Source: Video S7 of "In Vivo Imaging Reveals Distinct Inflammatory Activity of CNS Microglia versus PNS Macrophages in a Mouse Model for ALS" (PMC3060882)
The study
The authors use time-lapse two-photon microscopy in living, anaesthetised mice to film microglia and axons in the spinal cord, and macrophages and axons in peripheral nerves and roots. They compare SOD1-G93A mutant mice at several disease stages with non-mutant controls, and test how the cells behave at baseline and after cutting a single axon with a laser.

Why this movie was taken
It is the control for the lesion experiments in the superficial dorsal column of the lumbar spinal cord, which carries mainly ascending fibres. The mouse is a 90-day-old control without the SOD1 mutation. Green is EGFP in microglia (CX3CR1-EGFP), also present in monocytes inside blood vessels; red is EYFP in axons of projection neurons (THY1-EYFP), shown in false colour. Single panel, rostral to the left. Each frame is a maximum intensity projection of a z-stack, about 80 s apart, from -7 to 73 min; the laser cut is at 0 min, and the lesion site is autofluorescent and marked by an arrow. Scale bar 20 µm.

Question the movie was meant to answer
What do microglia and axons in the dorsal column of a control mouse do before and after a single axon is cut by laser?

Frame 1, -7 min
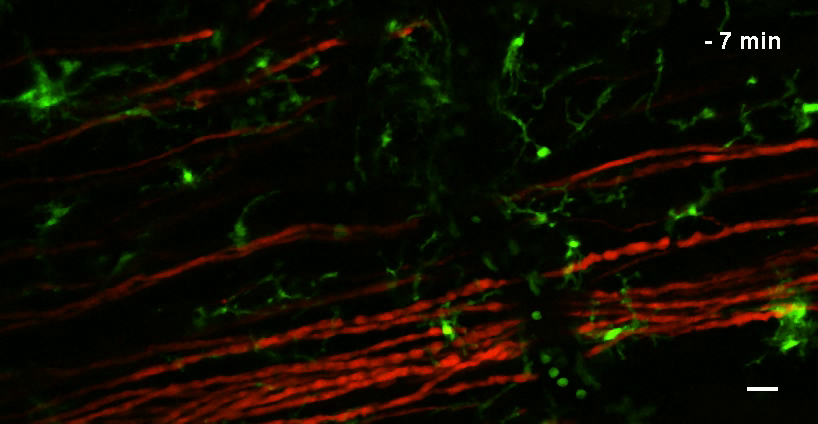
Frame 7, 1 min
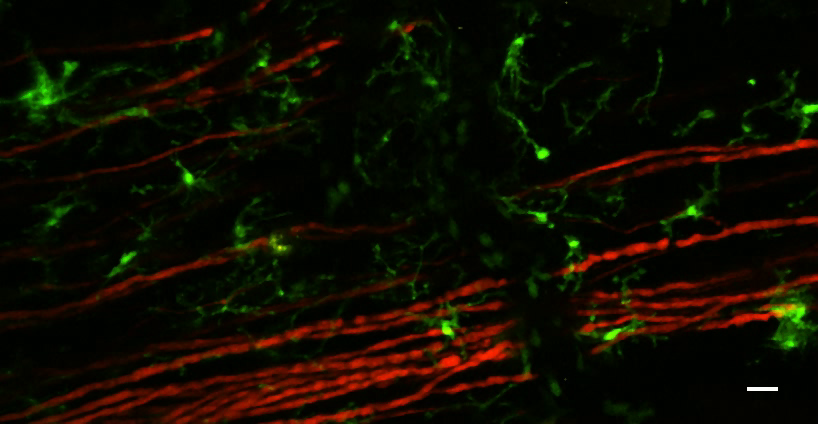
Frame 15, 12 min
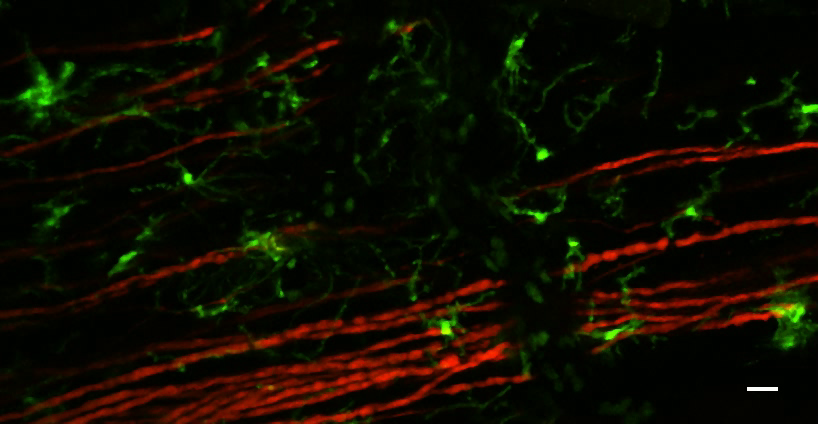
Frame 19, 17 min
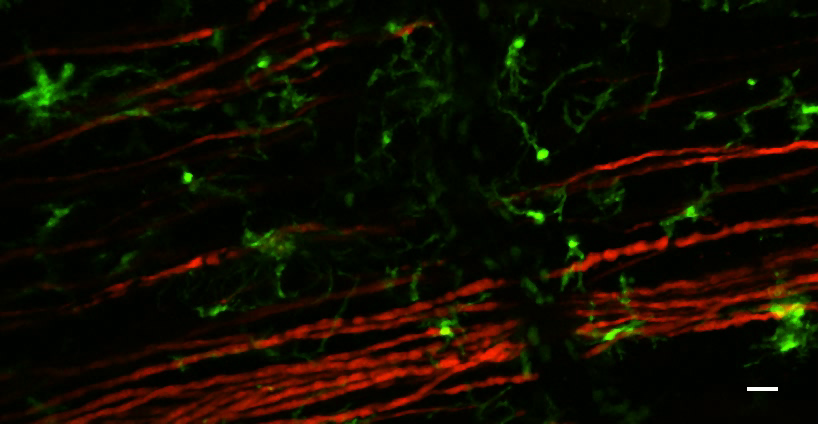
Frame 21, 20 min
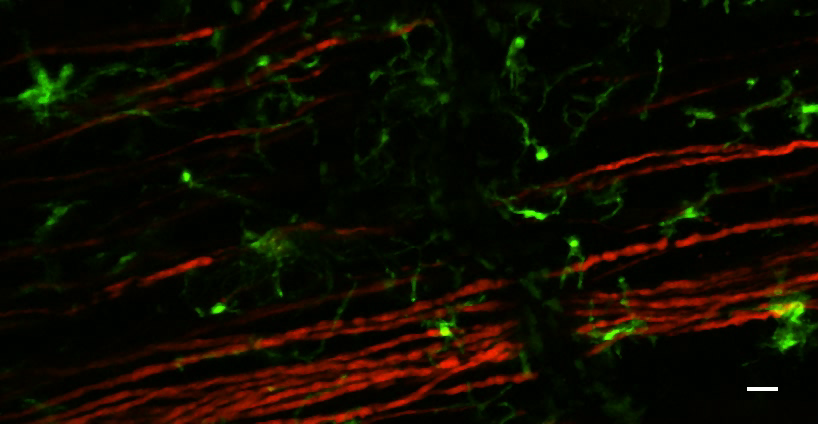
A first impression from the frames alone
The paired fibre across the vessel may be the caudal stump of the cut axon, and its EYFP pattern changes after the cut. Seen: extrapolating the cut axon across the dark band leads most directly to the upper caudal fibre. Both look double in places. Over the movie this caudal fibre stops being two smooth strands: one stretch thickens or kinks from about 17-24 min, a bulge is present nearer the vessel by 54-73 min, and the second strand dims. Its visible rostral end also moves away from the vessel by a few tens of micrometres. Inference: the soma-attached stump may be redistributing axoplasm or dying back more than 150 µm from the cut, and only one member of the pair may be affected. The notes counted this fibre as an uncut neighbour, so the claim that uncut axons stay intact depends on its identity. The match is uncertain because the vessel hides the crossing.

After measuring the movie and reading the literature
Axon strand far from cut slides and bunches
In one movie, a nerve-fibre strand about 240 micrometres from a laser cut, beyond a blood vessel, slid away from the cut and bunched into a swelling within an hour; it is probably the other end of the cut axon, but the vessel hides the join.

Two limits come first. The vessel hides where the cut axon crosses, and extrapolating it does not settle the match: it passes as near the thin fibre (4.6 px) as the upper strand (4.3 px). And sliding could be checked against an axon known to be cut in only one other movie.

What is seen is a local change in one strand. Before the cut the upper strand is smooth and its internal marks stay within 3 px. From about 15-20 min it becomes wavy, and by 50-73 min it carries a swelling. Its marks have then moved away from the vessel: 8 of 8 matched windows, from 28.5 px down to about 6 px, fading to 0.5-4 px beyond. Signal falls behind and rises in front while the total stays about level, so material has been bunched. The bundle (1 of 28 windows), thin fibre (0 of 9) and beaded axon away from the vessel (0 of 29) do not do this. One faint fibre gave shifts in both directions and is no control.

Other parts of the first reading fall away. The second strand dims with focus steps, and the visible end recedes in the uncut beaded axon too. "Only one member" is also doubtful, since 7 of 15 windows on the second strand shift caudally.

Is this the cut axon? In S8, where the cut axon is visible throughout, marks on the two sides move in opposite directions away from the cut, by up to 37 px caudally, after near stillness before it; three uncut fibres show scattered shifts only (11 of 84 windows over 5 px, none over 13). In S7 the rostral stump also moves away from the cut (8 of 15 windows). Against it, the piece between cut and vessel breaks without sliding, and the strand nearest the vessel hardly moves. S2 could not tell cut from uncut. I put the cut axon or its equally cut partner at about 68%.

Cause, force, the side of the cell body and any node at the stopping place are untested.

The paper says degeneration occurs on both sides but measures microglia; Figures 1-3 do not show this fibre. The nearest paper opened, PMC6588497, already describes two-way degeneration with some retraction and stopping at branch points. What may be new is the manner, internal sliding and bunching. The practical point is modest: this fibre should not serve as an uncut control.

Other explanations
1. Different axon, not cut here, degenerating by itself (surgery, vessel, light damage), with the cut axon continuing as the thin fibre or out of the plane: about 20%. For: geometry fits the thin fibre equally well; the thin fibre looks beaded in f24-50. Against: the thin fibre is continuous again at f60, does not slide (0 of 9 windows), and is single and faint; the S8 likeness.
2. The partner axon of the pair, cut by the same pulse: not separable from the main reading and counted within it, since both strands fade caudal to the cut and the lower caudal strand may shift too.
3. Drift, focus or projection artefact for the sliding: about 6%. Against: seen within stable-focus runs, graded, contiguous and stationary before the cut. For: lower strand and r288 show that focus can create shifts. For the second strand's dimming and the end recession, focus or shading is the best explanation (about 85%).
4. Microglia pulling: about 4%. A process ring forms near x=500-565, but the fibre there hardly moves and the swelling carries no green object.
5. Slow transport in an intact strand: about 2%; the material converges and thickens instead of passing.

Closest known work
PMC6588497 (opened, passages): nearest. Review of in vivo mouse spinal imaging: after laser injury, degeneration spreads both ways for hours as fragmentation and, less, retraction, often stopping at a branch point. Same: laser-cut spinal axon, both sides, retraction with a stopping place. Left as possibly new: internal marks sliding and signal bunching inside a still connected-looking stretch, followed minute by minute; the passages read do not describe it, and the primary papers it cites (Kerschensteiner 2005, Lorenzana 2015) were not opened.
PMC4437044 (opened, passages): dieback of YFP spinal axons after hemisection, 198 µm at 8 h, 292 µm at 48 h. Differs: large lesion, end position only, hours between images.
PMC5109185 (not opened; abstract): calpain-dependent acute degeneration of optic nerve axons, proximal and distal. Differs: tract, fragmentation.
PMC3060882 (opened): source, as described.

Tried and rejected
Registration to explain the shift by drift: too small. Nearest-peak tracking lost most features in the upper strand, and in S8 it failed to follow the moving front, so it was replaced by window matching, which does find the visible S8 case. S2 window matching: 18 of 36 cut-axon windows exceed 5 px, but so do 8 of 25 and 6 of 15 on two uncut fibres (up to 16 px), so S2 neither repeats nor refutes. Geometric crossing test: tie between upper and thin fibre; as a method check it put the bundle's top fibre 11.5 px from the beaded axon, so it is good to no better than about 10 px. A sharp fixed point is only approximate: an earlier run also gave +5 at x=672 and +10 at x=708, against +4 and less at 673-697 in a check.

